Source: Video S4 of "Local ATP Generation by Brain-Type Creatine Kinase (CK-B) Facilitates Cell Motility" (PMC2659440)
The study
The authors ask whether CK-B, an enzyme that regenerates ATP from phosphocreatine, and its position in the cell matter for spreading and migration of mouse astrocytes and embryonic fibroblasts (MEFs).

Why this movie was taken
To change enzyme position within the same cells. MEFs lacking CK-B and AK1 carry a membrane-anchored MYR-FKBP plus FRB-tagged CK-B (upper panels) or catalytically dead CK-B C283S (lower panels). Rapalog, absent on the left and added on the right, links FRB to FKBP to bring the enzyme to membranes. Cells were grown around a barrier on fibronectin (1 µg/ml on the title card); the barrier was removed, opening a cell-free area, and bFGF was added (100 ng/ml on the card, 200 in the methods). Time-lapse phase contrast, 10x objective, no fluorescent marker; stated interval 10 min, over 24 h. The movie opens with a title card; the last frame reads 24 Hr. No scale bar.

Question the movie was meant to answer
How do cell migration and cell shape compare between the four conditions over 24 h?

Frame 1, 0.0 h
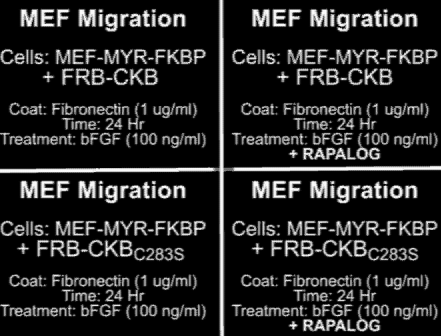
Mouse embryonic fibroblasts crawl by polymerising actin under the membrane at the leading edge, gripping fibronectin through integrins, and pulling the rear forward with myosin. In other work, actin turnover, myosin and ion pumps at the membrane all draw heavily on ATP, while bFGF acts as a motility signal and a cell-free gap gives the sheet a direction to move. CK-B can rebuild ATP from phosphocreatine on the spot, so its position could matter where local demand outruns diffusion from mitochondria and glycolysis.

These cells lack both CK-B and AK1, another enzyme that redistributes high-energy phosphate, so the returned enzyme is their main test variable. Rapalog should clamp FRB-CK-B onto myristoylated FKBP at membranes; without it, the enzyme should remain largely cytosolic. The C283S protein can be recruited the same way but cannot catalyse, so it separates local ATP supply from effects of rapalog or of crowding the membrane with protein.

No cells are visible yet: the card only sets out the four conditions, all on fibronectin with bFGF, with rapalog in the right-hand pair. Neither the starting front nor enzyme recruitment can be judged, and phase contrast will not show recruitment later either.

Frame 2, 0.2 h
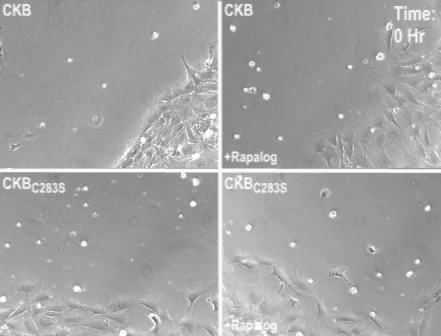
The fibroblasts are at the start of the assay (clock 0 Hr), with sheets facing open fibronectin, so this frame gives a baseline rather than any migration. Without rapalog, CK-B cells form a dense sheet with a fairly smooth edge, from which one cell extends a pointed process. C283S cells in both conditions mostly lie along their margin, as cells often do when confined by a barrier; they have probably not yet turned their front-rear axis toward the space.

The CK-B plus rapalog front is already looser, with several elongated cells pointing outward. That could be an early effect of membrane-bound enzyme, but local density, barrier removal or delay before imaging could explain it equally well, so later advance should be judged against each panel's own starting edge.

Small round, phase-bright cells in the gaps are probably detached or dying. One spread cell already sits ahead of the C283S plus rapalog front, so it should not count later as a migrant.

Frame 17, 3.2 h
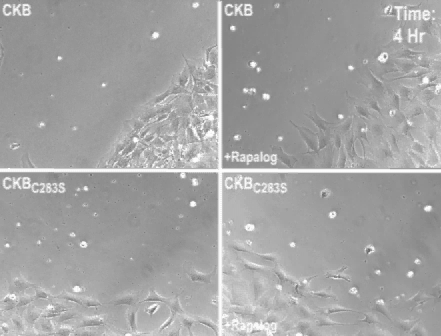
All four sheets have begun to relax into the free space (clock 4 Hr), and the CK-B plus rapalog fibroblasts make the most widespread outward protrusions. Their front cells send out broad, forked processes that run well past their starting edge, while the bodies behind gain only about half a cell length. A further cell has entered this field near its lower border and already crawls ahead of the front behind a broad lamella. Membrane-bound CK-B could be sustaining actin turnover there by regenerating ATP locally, but neither ATP nor enzyme position is visible, and these cells already pointed outward at the start.

Without rapalog, CK-B cells remain packed; their margin flattens and creeps forward a little, while the pointed process persists with limited advance of its cell.

C283S cells are not immobile. Without rapalog, they loosen, opening gaps, and one cell frees itself and moves its whole body outward by nearly a cell length, farther than the measured CK-B plus rapalog bodies. With rapalog, several cells edge forward, yet many still lie along the margin. The isolated cell remodels its processes but gains little ground. Different starting densities still limit comparison.

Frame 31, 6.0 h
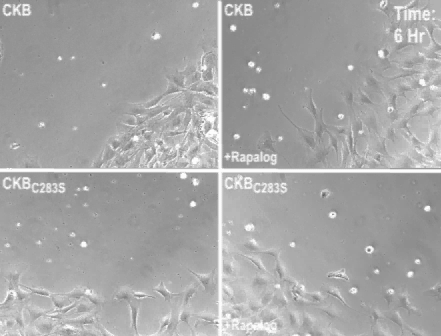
The CK-B plus rapalog fibroblasts still extend processes faster than most of them move their bodies (clock 6 Hr). Two front cells stretch their processes into thin, outward-pointing arms, yet their bodies gain only modest ground, and a cell farther along the front pulls its pointed process back. The exception is the cell that entered ahead of them: it keeps a broad, ruffled lamella, draws its rear out into a fine tail and crawls on alone, so its front and rear are better coordinated. Rounded gaps widen in the sheet behind, probably because cells pull on neighbours and their rears release slowly. Actin extension and myosin-driven retraction both consume ATP, so these shapes do not tell us which one membrane-bound CK-B might support.

Without rapalog, CK-B cells begin to break their smooth edge: the early pointed process has gone, and other margin cells elongate and reach outward. Cytosolic enzyme is therefore compatible with protrusion, perhaps after a delay set by crowding.

C283S cells stay active but make little net advance. Without rapalog, a compact cell leaves a gap to join its neighbours, and the lead cell sends out a process while barely moving. With rapalog, some margin cells reorient, while the isolated cell remains almost in place.

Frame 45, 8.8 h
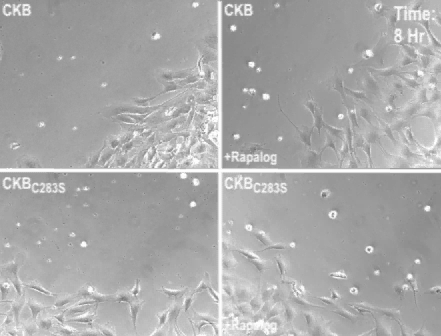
The fibroblasts combine crawling with division in this interval (clock 8 Hr). With C283S plus rapalog, one margin cell retracts its process, rounds up bright, splits into a paired body within about half an hour and leaves small, respreading cells. This is most likely mitosis, so cells without active CK-B can apparently still afford to divide, and new cells at this edge need not be migrants. Nearby, a bridging contact lets go and the freed cells elongate, a few edging outward; long cells elsewhere still lie along the margin, and the isolated cell stays put but draws in its processes.

CK-B cells without rapalog now align in parallel and push a tapered group of cells outward, strengthening the case for a delayed start rather than failed migration.

With rapalog, CK-B cells send out another broad protrusion, and the lone spread cell keeps crawling away ahead of the front. The longest thin arm grows about half as fast as before and its neighbour's forked process shortens. The large gap behind widens, probably under contractile tension. C283S cells without rapalog mainly reorient, with little net gain.

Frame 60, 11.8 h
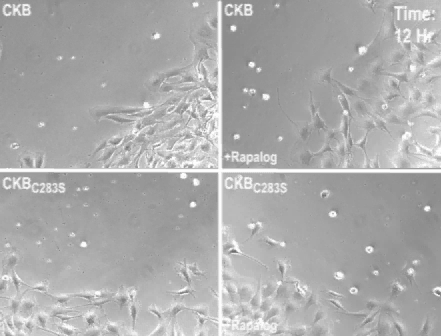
The leading fibroblasts in the CK-B panels now differ in how they advance (clock 12 Hr). Without rapalog, CK-B cells keep their parallel alignment and drive the tapered group farther out, while a second group advances beside it. The bodies follow their tips, so cytosolic enzyme is clearly compatible with directed crawling. Two spread cells also enter this field from its border, ahead of the sheet.

With rapalog, front CK-B cells gain less ground than earlier, and the lone crawler leaves the field. One front cell pushes a broad, probably actin-driven fan outward, but its body lags on a long stalk. The thin arm grows only slightly and the neighbouring fork narrows to a spike. Behind them, strained cells draw apart and gaps enlarge, as expected if contraction outpaces release of adhesions.

C283S cells without rapalog mostly hold their margin, although one group reorients and moves a spiky outpost ahead. With rapalog, margin cells separate and several now stand clear of the sheet, one trailing a long tail; cells here press against rounded, probably dead bodies. The isolated cell shrinks into a bright ball over about three hours, with no daughters visible. That is much slower than the rounding of the cell that divided, so it is losing adhesion and perhaps dying.

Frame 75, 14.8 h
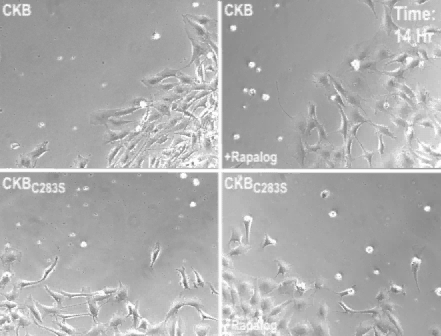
The fibroblasts are now limited more by letting go than by pushing out. C283S cells without rapalog show this best: cells of the spiky outpost stay stretched across shared contacts, then abruptly separate into narrow spindles, and one lies alone well ahead. Stored contractile tension was probably released as contacts failed, so inactive CK-B does not prevent single-cell escape.

With rapalog, the CK-B fan cell keeps a spread, ruffled front but gains little ground, while its neighbour's spike retracts to a blunt end. The thin strand fades and lengthens only slightly. Farther along the front, cells spread into a gap as a long process there disappears.

Without rapalog, the CK-B tapered group stalls while cells behind align further. The gain moves elsewhere: at the far end of this front another group pushes its lamellae out to a joint point, and a border cell draws out into a spindle ahead of the sheet.

With C283S plus rapalog, the isolated cell remains a small, still ball, which now favours death or lasting detachment over mitosis. Two other cells become teardrop-shaped: one has crawled out from the margin with rounded bodies stuck to its front and a long tail behind, and one at the margin takes hold of another such body. Fibroblasts can engulf dead cells (PMC5712531), but only attachment is visible here.

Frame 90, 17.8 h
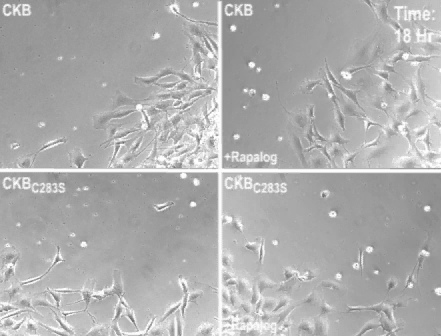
The fibroblasts now show that a long process pays off only when the rear lets go. The lone C283S cell without rapalog is the clearest case: free of neighbours, it draws in compactly, re-extends and crawls about two cell lengths farther from the sheet (clock 18 Hr). Cycles like this need ATP, so other sources probably suffice without active CK-B; in podocytes, glycolysis supplies the ATP for lamellipodia (PMC4683464). Two other freed spindles meet and reconnect with the margin. At the opposite end of that front, a cell stretches outward on a thin tether, balls up and respreads without dividing.

With rapalog, a C283S margin cell drags its attached rounded body outward, leaves it behind and ends as a narrow spindle well clear of the sheet. A neighbour reaches out and touches the long-tailed cell that crawled out earlier. The rounded isolated cell does not move.

CK-B cells with rapalog mostly remodel. Cells arched around a round gap lose contact and recoil, and one long cell frees its rear, yet the fan shrinks and the front gains little, though a neighbour sends out a new spike.

Without rapalog, CK-B cells broaden their flat lamellae while the leading tip holds its place. At the far end of the front, one cell snaps away from the shared point and moves outward, bright-headed with a long tail.

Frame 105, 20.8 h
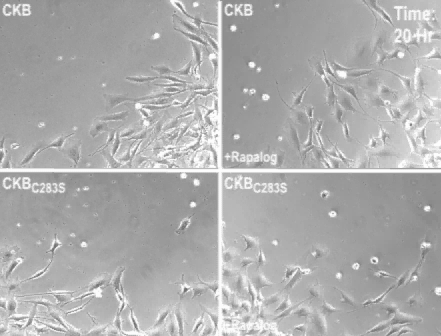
The fibroblasts are turning and breaking links more than gaining ground, so persistence of direction now matters as much as motility (clock 20 Hr). The lone C283S cell without rapalog shows this: it alternates compact and spindle shapes, but travels sideways and back toward the sheet, each by a little under a cell length. Away from neighbours, it probably lacks contact cues that keep polarity pointed outward, as contacts do in neural crest clusters (PMC2913244).

With rapalog, CK-B cells behind the front briefly line up end to end around a gap, then the chain snaps and leaves a short spindle. Another long cell lets go of its neighbour and shortens, as expected from stored myosin tension. The former fan cell swings along the front toward the thin strand, adding little advance.

Without rapalog, CK-B cells thin into parallel spindles and two tips creep outward, while a lower lamella narrows. Ahead of the sheet, the cells that came from the border stretch toward it.

With C283S plus rapalog, one cell leaves its cluster and spreads ahead. A long margin cell reorients into a chain that reaches the long-tailed cell, and the lone spindle turns back to join this chain, so here too an escaped cell does not keep its outward course.

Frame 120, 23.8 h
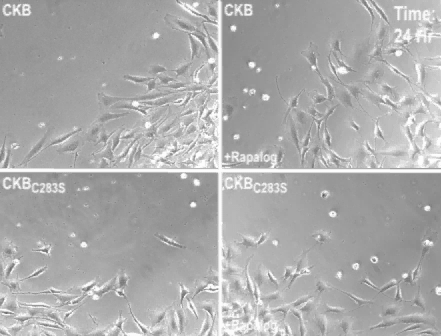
The fibroblasts end the assay (clock 24 Hr) still motile and repolarising. With rapalog, CK-B front cells renew their push: two former cluster members send broad-tipped protrusions into open space, one trailing a long tail. The thin strand barely changes, and the short spindle behind contracts further.

Without rapalog, one CK-B cell lengthens behind a flared tip and advances slightly, while the tip above holds.

The lone C283S cell without rapalog compacts, moves back toward the sheet by nearly its own length, then re-extends along a new axis, probably rebuilding its actin polarity. It has now given up about three quarters of the ground gained after its escape. At the opposite end of that front, the outward tether fails, leaving a small spiky cell and a spindle.

With C283S plus rapalog, one cell moves ahead on a lengthening tether, while the chain to the long-tailed cell partly rearranges.

Overall, membrane-recruited active CK-B accompanied the most widespread early protrusion, consistent with local ATP support, but neither catalysis nor recruitment was indispensable for crawling. Unequal starting fronts and one field per condition prevent a firm ranking.

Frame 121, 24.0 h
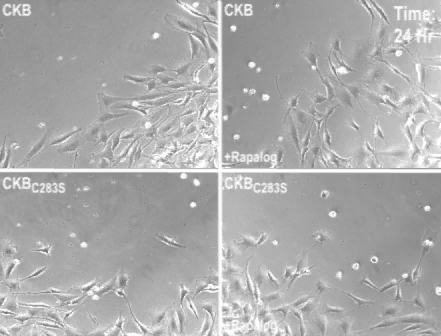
The fibroblasts make no resolvable move in this last step (clock still 24 Hr): every front cell, tether and contact in all four panels keeps its shape and place. Several cells shifted visibly in the step just before, and near-still steps recur throughout the movie, so this one is most likely a repeated image and says nothing about exhausted ATP or arrested motility.

The flared lamella of the CK-B cell without rapalog, the thin strand with rapalog, the lone C283S spindle and the tether behind the C283S plus rapalog leader therefore stand as endpoint shapes. They are momentary balances between actin-driven extension, adhesion and myosin tension, and similar elongated forms occur in all four conditions. Final shape alone therefore cannot reveal where CK-B sat or whether it was catalysing. The better evidence remains each sheet's advance from its own starting edge.

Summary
Fibroblasts crawl by extending actin-rich protrusions, gripping fibronectin, and contracting and releasing the rear, all of which need ATP. CK-B can regenerate ATP locally; rapalog should hold it at membranes, though neither recruitment nor ATP is visible here.

By 4 h, the CK-B plus rapalog front had sent out the most outward protrusions, from an already loose start, and one cell with a broad lamella crawled ahead of it until it left the field at about 11 h. From 6 h protrusions outran most bodies; at 12 h one cell carried a broad fan while sheet gaps widened, and fresh protrusions appeared by 24 h.

Without rapalog, dense CK-B cells started slowly, then aligned and pushed out a tapered group between 6 and 12 h; later gains came at the far end of the front. C283S sheets mostly remodelled along their margins, but their cells escaped one by one. Without rapalog, one crawled about two cell lengths ahead at 15–18 h, then gave back about three quarters of its gain by 24 h. With rapalog, a margin cell probably divided near 8 h, several cells stood clear by 12 h, others crawled out at 12–18 h carrying rounded, probably dead bodies, and one led on a tether by 24 h. An isolated cell there rounded up and probably died. ATP from other sources, probably glycolysis and mitochondria, therefore supported considerable movement.

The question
The movie answers partly. Active CK-B plus rapalog accompanied the most widespread early protrusion (0–4 h), with long forked or fan-like processes at 6 and 12 h, but one C283S cell body moved at least as far in those first hours. CK-B without rapalog moved later, as a more cohesive, parallel group, and a rough outline of the cell-covered area gives the two CK-B fields similar gains by 24 h. C283S fronts advanced less as sheets, and more by single cells leaving. A companion movie of the same paper fits this split: cells with YFP and no CK-B scatter as spindles, whereas CK-B and permanently membrane-anchored CK-B sheets advance together, the anchored one strongly from a dense, smooth edge. The pattern fits a benefit from active enzyme, but an extra effect of rapalog is not shown here: starting density and alignment differed, each condition has one field, and recruitment was not shown. Final shapes overlap, with spindles and tethers everywhere, so no condition has a distinctive shape at 24 h.

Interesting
1. A CK-B plus rapalog cell's thin process keeps growing at its tip, but ever more slowly: its growth halves after 6 h and is nearly zero after 15 h, while the strand stays in place to 24 h. Adhesion release may limit travel more than extension, or the strand may become a retraction fibre. Slowing: confident; cause: low confidence. Test: image paxillin and actin, vary fibronectin dose, and count stalled processes across conditions.

2. CK-B cells without rapalog advance as aligned groups, whereas the rapalog front is looser with enlarging gaps. Membrane enzyme could boost contractility and weaken contacts, or density alone could set this. The difference is clear; a link to enzyme position is doubtful, because looseness preceded the movie's first cell frame and the membrane-anchored CK-B sheet in the companion movie stays cohesive. Test: match densities, add rapalog midway, and measure traction and cadherin.

3. Escaped C283S cells do not hold their course: without rapalog one wanders sideways and back by 20–24 h, and with rapalog a lone spindle rejoins a chain by 20 h. Contact with neighbours may maintain outward polarity, as in neural crest (PMC2913244), or active CK-B may aid persistence. Confident of both turns, but only two cells; weak on cause. Test: track many isolated and sheet-edge cells of each genotype, with and without rapalog.

